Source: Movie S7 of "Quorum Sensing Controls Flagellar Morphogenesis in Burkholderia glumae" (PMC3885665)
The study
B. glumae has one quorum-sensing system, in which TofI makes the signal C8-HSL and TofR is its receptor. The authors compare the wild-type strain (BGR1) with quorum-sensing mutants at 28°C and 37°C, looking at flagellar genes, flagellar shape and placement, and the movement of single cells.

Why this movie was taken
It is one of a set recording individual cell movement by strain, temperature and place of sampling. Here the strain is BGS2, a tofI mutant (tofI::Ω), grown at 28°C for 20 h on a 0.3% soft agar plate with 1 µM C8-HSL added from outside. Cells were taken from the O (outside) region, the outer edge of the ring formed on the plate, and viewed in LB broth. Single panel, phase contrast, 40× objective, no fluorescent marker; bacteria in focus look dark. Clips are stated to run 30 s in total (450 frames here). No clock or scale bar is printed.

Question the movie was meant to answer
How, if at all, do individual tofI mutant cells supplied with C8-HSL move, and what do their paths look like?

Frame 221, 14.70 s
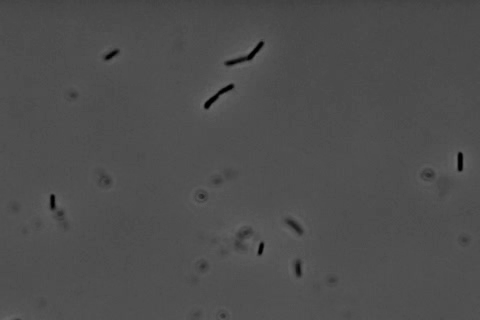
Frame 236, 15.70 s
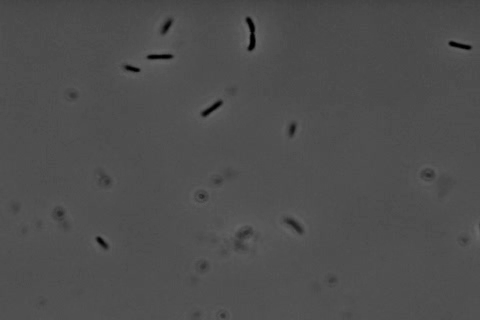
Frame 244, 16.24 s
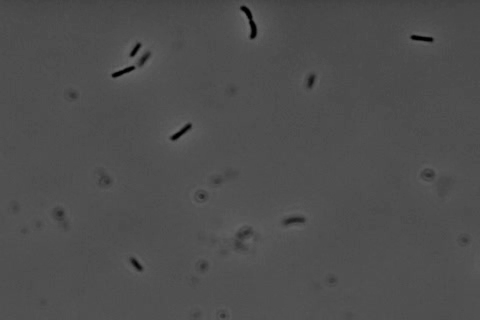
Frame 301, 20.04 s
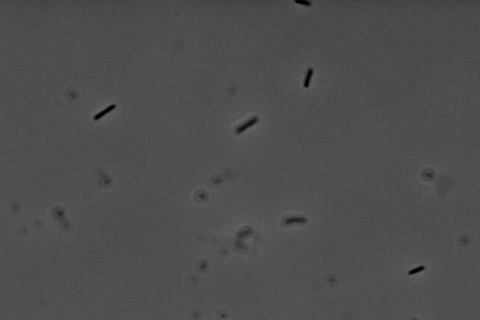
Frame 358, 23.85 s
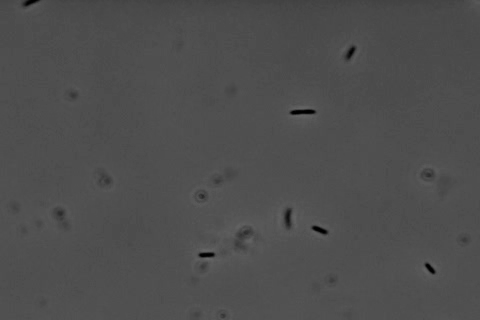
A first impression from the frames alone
One long rod reverses three times in under five seconds at similar speed either way, with little lasting change of axis after the first two. Seen: the rod goes from leftward to rightward near 16.6 s, backs away near 18.4 s, and heads back across the field after about 20.9 s. The central long rod stops near 18 s and retraces its line. Paths are retraced tail-first rather than broken by large random tumbles; only the third reversal includes a larger swing and a final axis change of about 35 degrees. Established: bacteria with polar flagella can push or pull by switching motor direction, whereas peritrichous tumbles usually randomise direction. Inference: these supplied tofI cells use run-reverse motility, so their flagella are probably polar or act as one polar bundle. The intervals between reversals (roughly 2 to 2.5 s) could be a useful signature of the strain or of C8-HSL supply, but three events in one cell give no distribution.

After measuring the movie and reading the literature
A rod-shaped bacterium reverses without turning around
One swimming bacterium backs up three times in about five seconds without swinging its body round; a few neighbours and two untreated mutant cells do the same, which is ordinary for bacteria with flagella at one end and shows no sign of being caused by the added signal.

What could not be tested comes first. No flagella are visible, no motor-switch mutant was filmed, the movie of mutants with misplaced flagella (S5) could not be scored, and no wild-type reversal was confirmed by eye. The cause of the reversals is therefore inferred.

Burkholderia glumae carries several flagella at one pole. Here a tofI mutant, supplied with C8-HSL, was taken from the edge of its swimming ring. The first reader noticed a long rod shuttling back and forth.

That is correct: 3 of 3 reversals in this rod, and 1 of 1 in the central rod, are real. The heading turns by 151 to 179 degrees while the body axis shifts by only 5 to 17 degrees, so the rear pole becomes the front. Consecutive frames show no somersault or swap with a neighbour.

Some details need correction. Main-leg speeds are similar (4.1 to 5.3 px per frame), but one leg fades to 1.4 and the cell stalls before the last. The paths soon part instead of being retraced. The first reversal happens in contact with a smaller cell; the other two do not visibly.

The wider pattern is weaker than the reader implied. Of 51 turns scored in the movie, 36 kept the same pole in front, and only 15 were called pole swaps. By eye 8 of those 15, in 6 of 41 tracks, are reversals; the rest are possible, unclear or false. The excess of sharp turns (9 of 25) includes three that were not pole swaps, and S1 and S4 showed no such excess, so I do not lean on it.

Untreated mutant cells also back out: 2 of 2 events viewed in S4. Candidate rates overlap between movies, though false calls make this a weak comparison. Two intervals from one cell cannot be a signature of strain or signal.

The likeliest cause is ordinary run-reverse swimming by a polar tuft. The paper reports polar flagella in edge cells, and its images show tufts and restored polar FlhF with C8-HSL. Jammed E. coli and confined Salmonella show that reversing alone does not prove this.

The paper calls these cells normal swimmers and draws only smooth paths for this condition, yet Figure 5A and 5D draw doubled-back paths for wild type and unsupplied mutant. The nearest work, on Caballeronia insecticola, calls reversal the general pattern of polarly flagellated species. What remains new is a species example, of low interest.

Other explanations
1. Contact-driven reversal without motor switching (E. coli, PMC7326100). For: 1 of 3 focal reversals is in contact with a neighbour. Against: 2 of 3 are not visibly so. About 30% for reversal 1, about 10% for the others; unseen contact with the glass is not excluded.
2. Nonpolar or bipolar cell moving its bundle to the other end. For: Salmonella does this in channels; about half of M-region BGS2 cells at 28 C are nonpolar. Against: O cells are reported polar. About 12%.
3. Tumble or end-over-end flip. Against, for these rods: axis ranges and frames. Under 2%. It remains open for other cells: T72 tips on end.
4. Identity swap in the two long rods. Against: continuous tracks. Under 2%.
5. C8-HSL or strain signature. Candidate rates per 100 cell-frames overlap: S7 0.53 (0.30-0.88), S8 0.44 (0.23-0.77), S4 0.43 (0.17-0.89), S1 0.35 (0.09-0.89), S2 0 (0-0.90), but with many false calls this excludes only a large difference. Under 5%.
6. Skipped frames: change step size, cannot change the sign of motion.

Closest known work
Nearest: PMC12820085 (opened at passages): Caballeronia insecticola, Burkholderia group, repeatedly reverses in bulk liquid, called the general pattern of polarly flagellated species. Same: back-and-forth swimming. Differs: other species, flagella labelled, no quorum-sensing mutant. Left as new: only that individual B. glumae tofI cells do this, with (S7, S8) and without (S4) C8-HSL.
PMC5711944 (opened at passages): polar-tuft P. putida reverses near 180 deg. Same: pattern and tuft. Differs: genus; flagella imaged.
PMC7326100 (opened at passages): jammed E. coli reverses without motor switching. Same: back-out after contact. Differs: peritrichous.
PMC3885665 (source): doubled-back tracks drawn in Fig. 5A and 5D. Differs: not named or measured.
PMC9021275, PMC12205082: search results only, not opened.

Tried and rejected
Body flip and identity swap in the two long rods: rejected. A movie-wide clustering near 180 deg: not relied on, because only 6 of the 9 sharp turns were scored as pole swaps, and S1 and S4 showed no excess. Automated event lists taken at face value: rejected, since 7 of 15 main-movie calls and 3 of 6 viewed in other movies were doubtful or false. A rate difference by strain or signal: not found, weak test. Duplicate frames: none; skips in all four movies checked, irregular in S1 and S4, so no physical speed comparison. Straightness across movies, 0.62-0.82, showed no clear order; S5 (0.57) is not comparable.

